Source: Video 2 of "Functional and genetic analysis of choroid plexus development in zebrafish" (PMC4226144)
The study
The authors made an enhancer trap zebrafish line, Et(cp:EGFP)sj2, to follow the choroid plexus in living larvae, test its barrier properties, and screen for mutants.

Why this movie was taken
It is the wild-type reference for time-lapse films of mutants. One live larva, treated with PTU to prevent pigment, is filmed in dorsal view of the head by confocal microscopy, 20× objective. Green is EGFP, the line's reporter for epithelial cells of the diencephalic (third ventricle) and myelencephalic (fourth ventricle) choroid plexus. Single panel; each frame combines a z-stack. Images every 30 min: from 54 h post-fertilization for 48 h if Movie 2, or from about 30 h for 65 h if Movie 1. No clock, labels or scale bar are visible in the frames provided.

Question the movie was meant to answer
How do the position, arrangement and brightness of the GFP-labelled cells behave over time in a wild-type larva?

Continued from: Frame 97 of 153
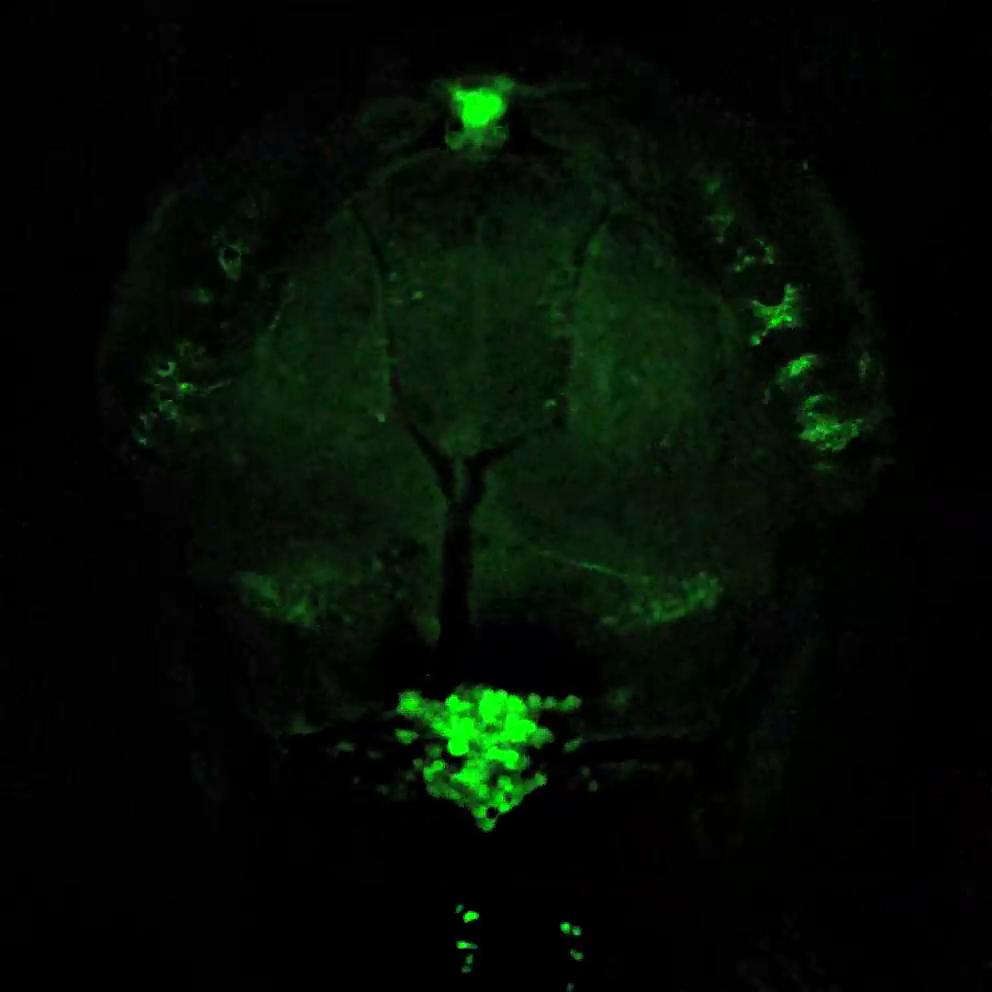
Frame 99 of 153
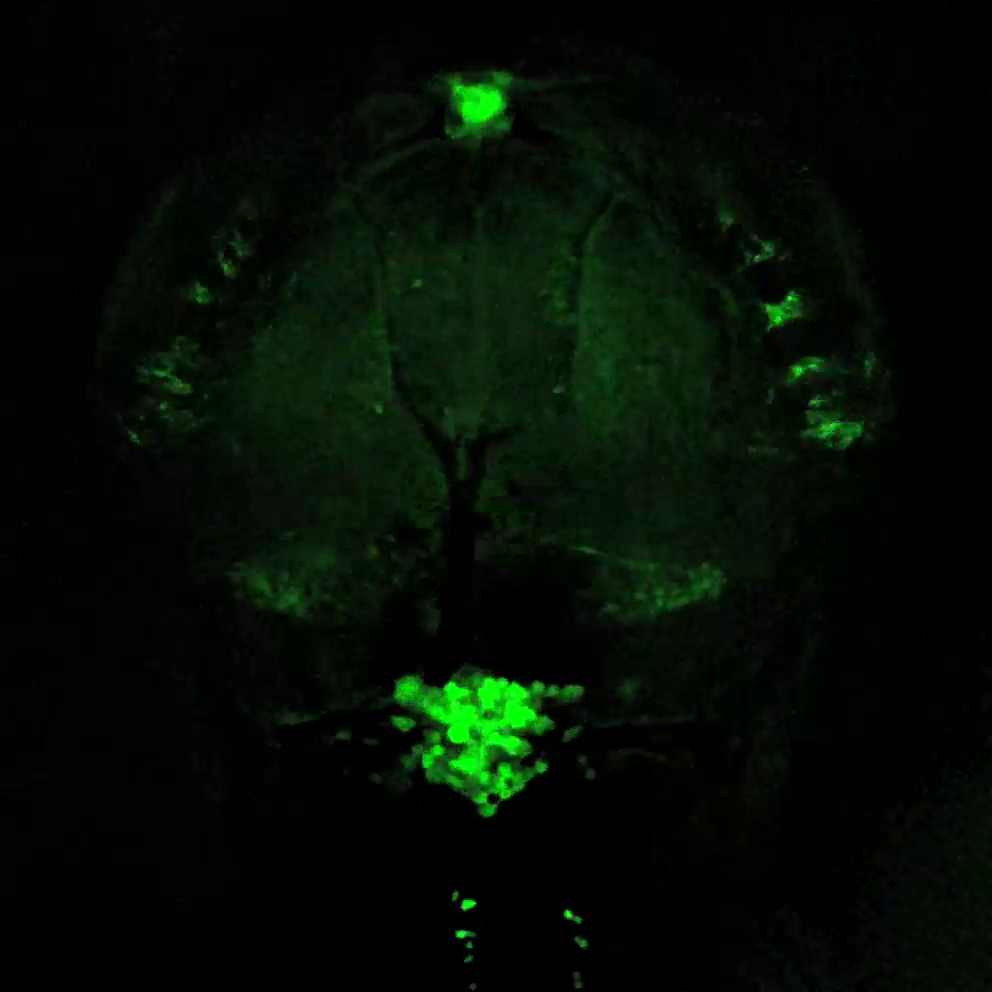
The hindbrain plexus behaves as one linked sheet while the upper head shifts abruptly, within one half-hour image interval. The midbrain fork moves forward most, the plexus and the paired spots behind it somewhat less and about equally, while the eyes and the core of the front cluster hardly move. The left knob, right arm, bright midline cells and ringed dark hole keep their order and spacing, so the epithelium is carried, not migrating. Its width grows only marginally. Movement largest in the most dorsal tissue and least at the eyes suggests a slight nose-down pitch of the head, a change of posture or mounting, rather than the slower tail-weighted straightening seen before.

In the front cluster, the rear cells move forward more than the bright core, closing the dark gap between them, and the arms of the midbrain fork look shorter, both as a pitch would produce without real merging. How clearly the two groups separate there therefore depends partly on viewing angle. For the same reason, the core's softer EGFP is not evidence of falling enhancer activity; the plexus stays bright.

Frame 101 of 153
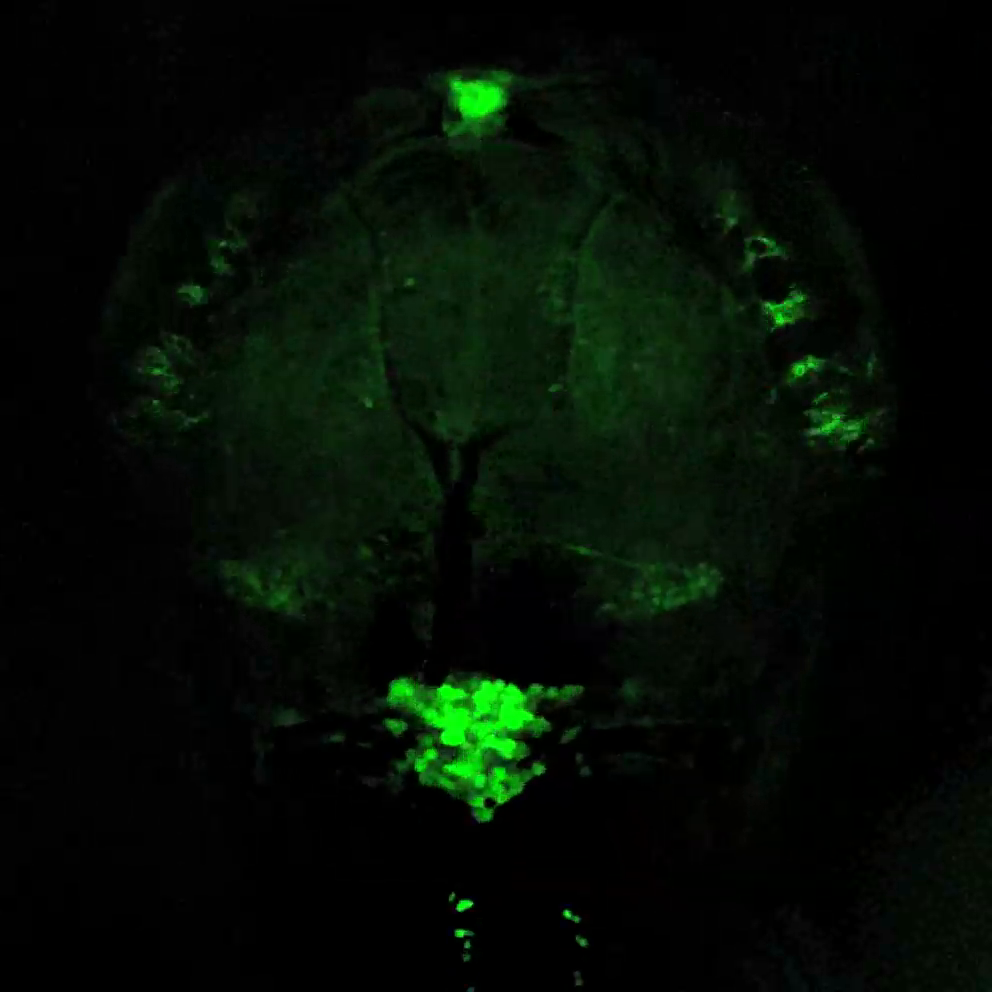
The hindbrain plexus holds its cellular arrangement while the head settles slightly, with no sign of new convergence. Its left knob, bright midline cells and ringed dark hole keep their order, and the rear tip edges tailward with the front margin. The left knob and central cells shift a little leftward while the right arm's tip stays put, so the sheet looks about 2% wider. The left eye and the small midbrain spots shift the same way, but the right eye barely moves. This probably reflects a slight roll of the head, perhaps with some growth or stretching of the thin roof, rather than cells migrating out of the plexus.

EGFP shows no clear rise in either the hindbrain plexus or the front cluster. The dim fringe at the plexus's front margin weakens, but a change in viewing angle could explain that without cell loss.

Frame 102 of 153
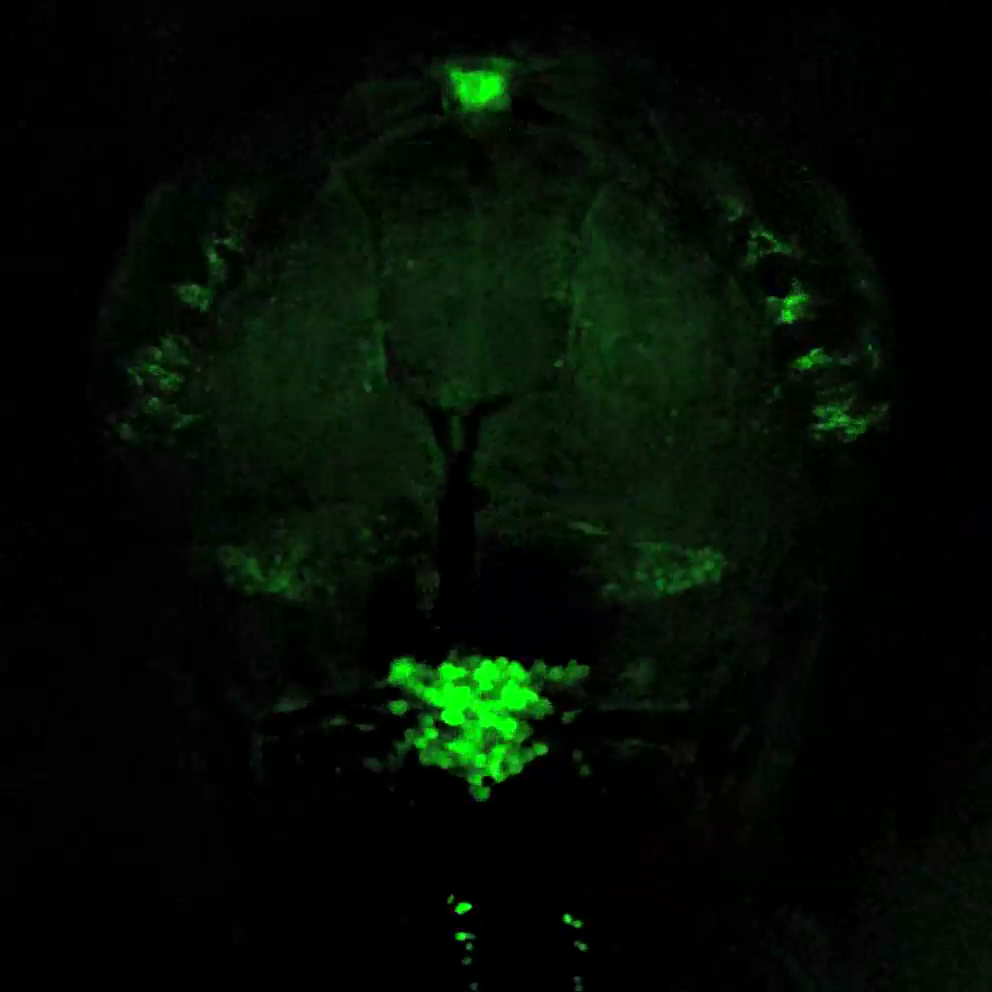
The hindbrain plexus is carried forward as an intact sheet, with no sign that its cells are rearranging. The left knob, the right arm, the bright central cells and the ringed dark hole shift together, keeping their order and the sheet's length, while its width grows only marginally. This suggests epithelial cells that hold firmly to their neighbours, although their junctions cannot be seen.

The carriage is uneven across the head. The midbrain fork moves forward most, the plexus somewhat less and the front cluster less still, while the eyes hardly move and the paired spots behind edge tailward. A slight nose-down pitch of the head probably explains this better than the whole larva sliding. The renewed gap between plexus and spots also supports the view that their earlier approach was largely postural.

The dim rear cells of the front cluster are now less distinct from its core, again probably because of viewing angle. EGFP shows no clear rise in either cluster, so this interval reports posture more than differentiation.

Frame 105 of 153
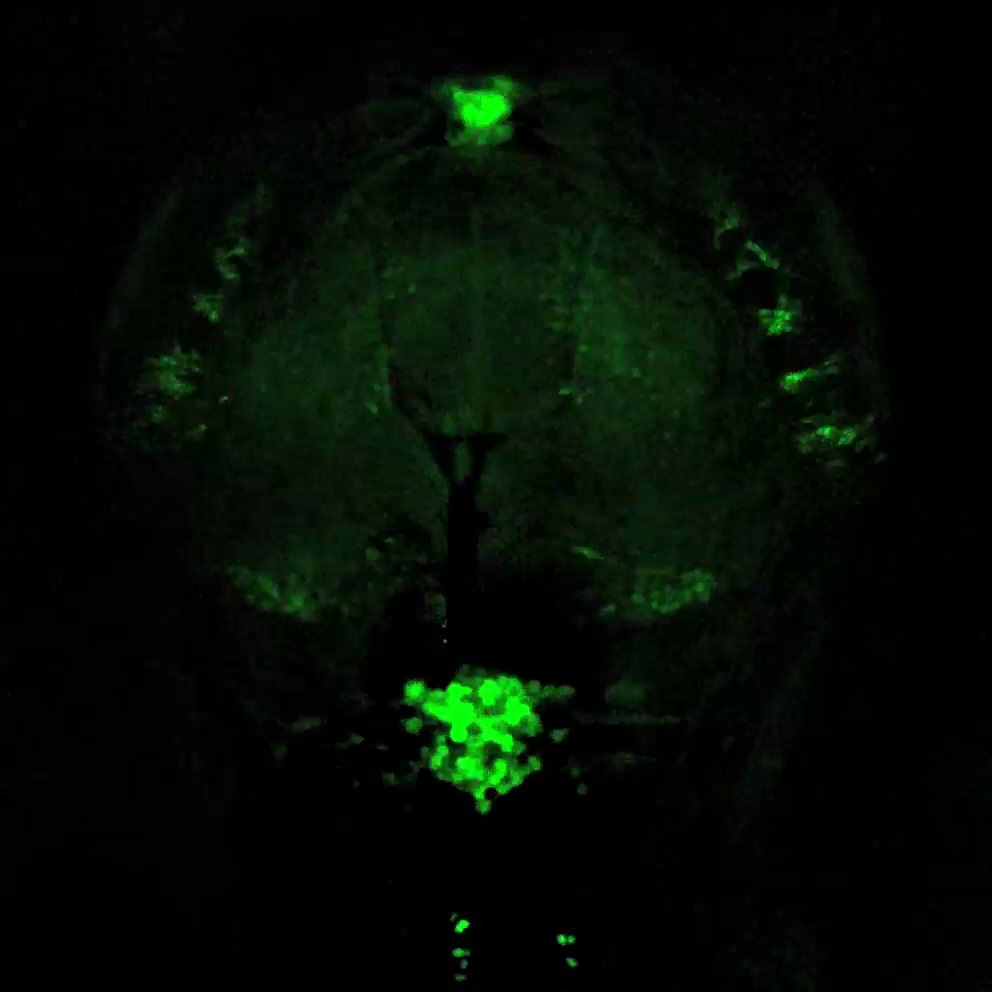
The hindbrain plexus draws its sides inward again as the head settles back. The left knob, the right arm and most nearby dim flank cells move toward the midline, mainly in the last half-hour step, while the bright central cells and ringed dark hole keep their order. The sheet narrows by roughly a seventh, well beyond undoing its slight recent widening, whereas eye spacing shrinks only slightly, so head tilt alone fits poorly. Linked cells may be tightening together. Because the change is so quick, a passive response of the thin roof, such as recoil after a fall in ventricular pressure or a local change of angle, is at least as likely as active convergence. One dim cell beside the right rear barely follows, so it may be less tightly linked.

In the dark space just ahead of the plexus, tiny bright specks appear with that last step. They may be cells or debris in ventricular fluid, and their timing hints that the fluid space was disturbed, though it proves no cause.

The midbrain fork moves tailward most, the plexus and front cluster less, largely reversing the earlier pitch. Cells behind the front cluster's bright core reappear, confirming that their visibility depends on posture. EGFP shows no clear rise.

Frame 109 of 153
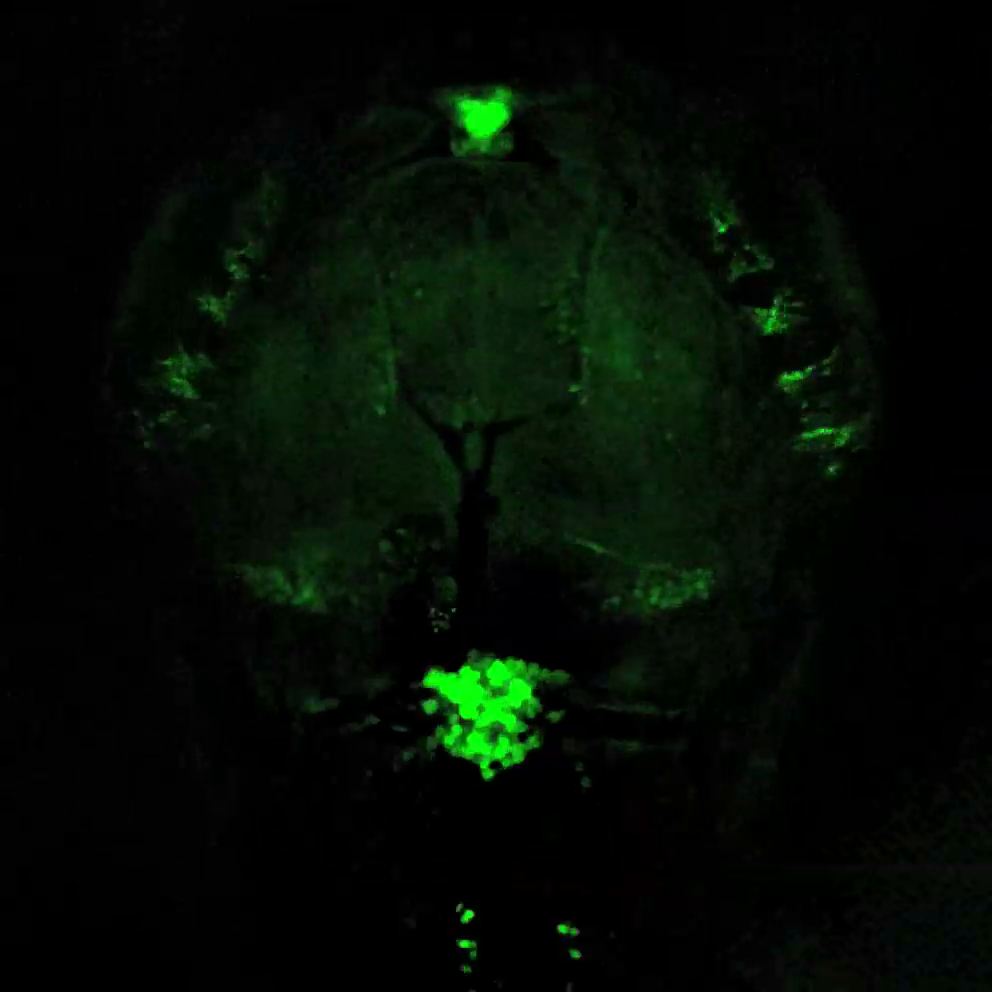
The hindbrain plexus tightens again, now along the midline as well as across it. Its left knob, earlier a separate rounded unit, closes against the main cluster. The rear tip moves forward much more than the front margin, and the ringed dark hole travels with it. Width falls by about an eighth and length by about a tenth, mostly in the first of two half-hour steps, while eye spacing and the distance from the front cluster to the paired rear spots shrink only a few percent, so general head shortening or tilt explains little of it. The bright cells keep their pattern as it shrinks, as expected of a linked sheet.

The narrowing continues instead of rebounding, so a brief elastic recoil becomes less likely. Gathering of linked cells could explain it, but so could collapse, doming or local tilting of the thin ventricular roof, which would shorten the sheet in this projection without active contraction. The dim cell beside the right rear still lags, fitting weaker linkage or another layer. The specks in the dark space ahead of the plexus multiply into a small patch, probably loose cells or debris in the fluid.

The front cluster moves slightly tailward with its two-group pattern intact. EGFP shows no clear rise in either cluster.

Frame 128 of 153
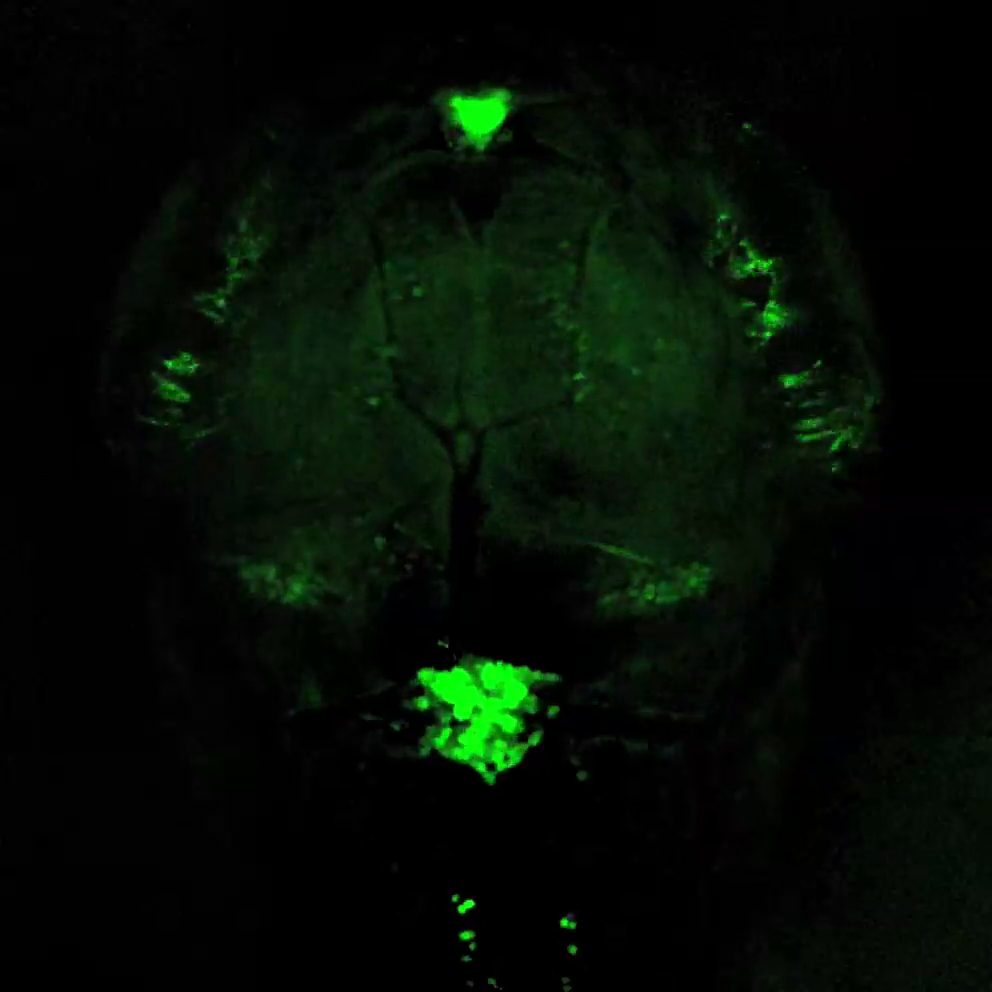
The hindbrain plexus keeps its newly compact form but stops tightening. Its width and length stay within a few percent, and the eyes keep nearly the same spacing, so the epithelium neither recoils nor spreads over several hours. The left knob, right arm and midbrain stem all shift slightly left together, which is carriage by the brain. The tightening therefore looks like a step that is kept rather than a continuing process.

Change now occurs mainly inside the sheet. Dim gaps among the front cells fill and the front margin brightens, so late cells are probably accumulating EGFP or rounding up against neighbours; near-saturation hides which. Dark gaps remain at the rear, and the flank cell beside it stays apart. The specks ahead of the plexus brighten sharply early in the interval, then fade, changing shape from image to image, as loose cells or debris in moving fluid would.

The front cluster's bright core broadens into a smooth wedge while its dim rear cells, probably pineal, become less distinct, through brightening or overlap. A dark space gradually opens behind it between the midbrain halves, perhaps a widening cleft or a new viewing angle.

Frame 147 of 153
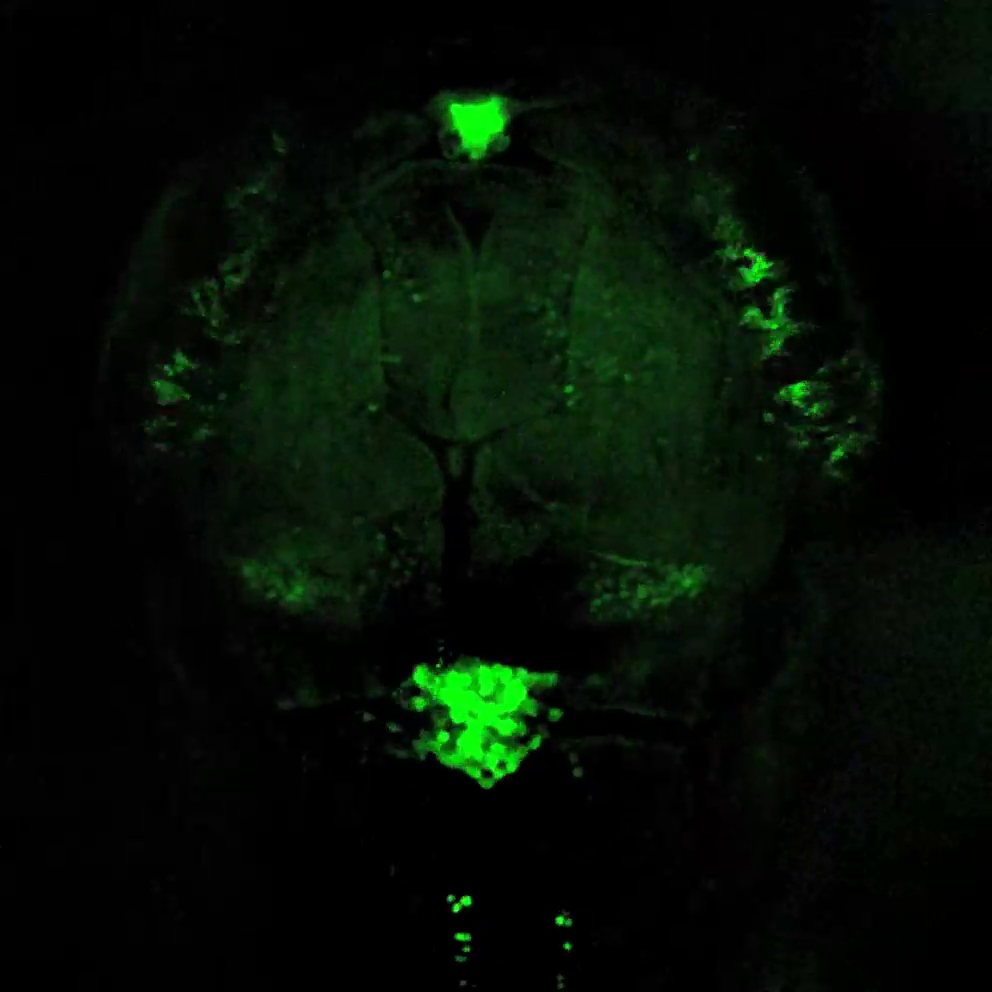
The hindbrain plexus now behaves as a stable epithelial sheet. Its length and width each grow by only a few percent, the width mainly on the left, which could be a small roll of the head or slow growth. The ringed dark hole at the rear persists, and the separate right-flank cells neither join nor leave. The compaction has therefore been held through a second long interval, as expected if cells stay firmly linked, although junctions are not labelled.

Inside the sheet, rounded cells remain distinguishable and some dim rear gaps fill gradually, probably through late EGFP accumulation or closer packing. Faint labelled cell groups on either side ahead of the plexus, possibly cerebellar, keep their places, so they do not appear to supply it with cells. Specks just ahead of the plexus flare up and fade again between images, so they are probably loose material in the ventricle rather than cells joining the sheet.

The midbrain fork and front cluster drift tailward while the plexus hardly does, suggesting slight pitch. Dim cells reappear behind the front cluster's core, so their earlier loss was probably overlap from viewing angle. The core's bright area grows by about 15%, suggesting more cells reach high EGFP there. In the hindbrain plexus any rise is small and mostly hidden by near-saturation.

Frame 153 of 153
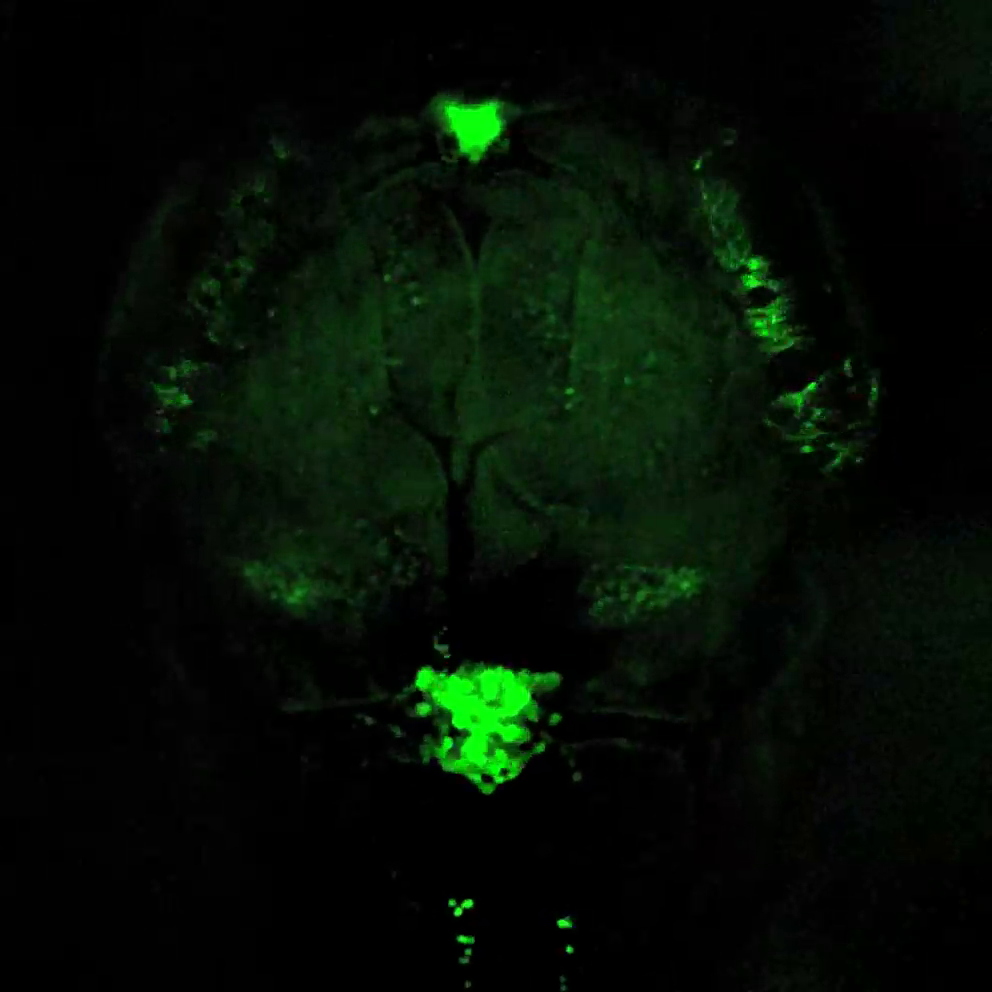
The hindbrain plexus ends the film as a held, compact sheet. Its width and length barely change, and the left knob, right arm, rear dark holes and separate right-flank cells keep their order. The plexus and the paired rear spots edge tailward and slightly right while the front cluster edges slightly left, so a small turn of the head, with some settling, explains the movement better than cell migration. Gaps inside the sheet shift subtly without consistent filling, and EGFP shows no clear further rise, though near-saturation limits that reading.

The small specks just ahead of the plexus flare up once more and change shape and place between images, as they have on and off since the sheet tightened. They are probably loose cells or debris moving in ventricular fluid, and nothing shows them joining the plexus.

Over the whole film, this larva's hindbrain plexus gathers scattered labelled cells, brightens cell by cell, tightens once more, then holds its form. The front cluster brightens into a compact core, which fits diencephalic plexus, with dimmer cells behind it that are probably pineal, although no marker proves either identity here.

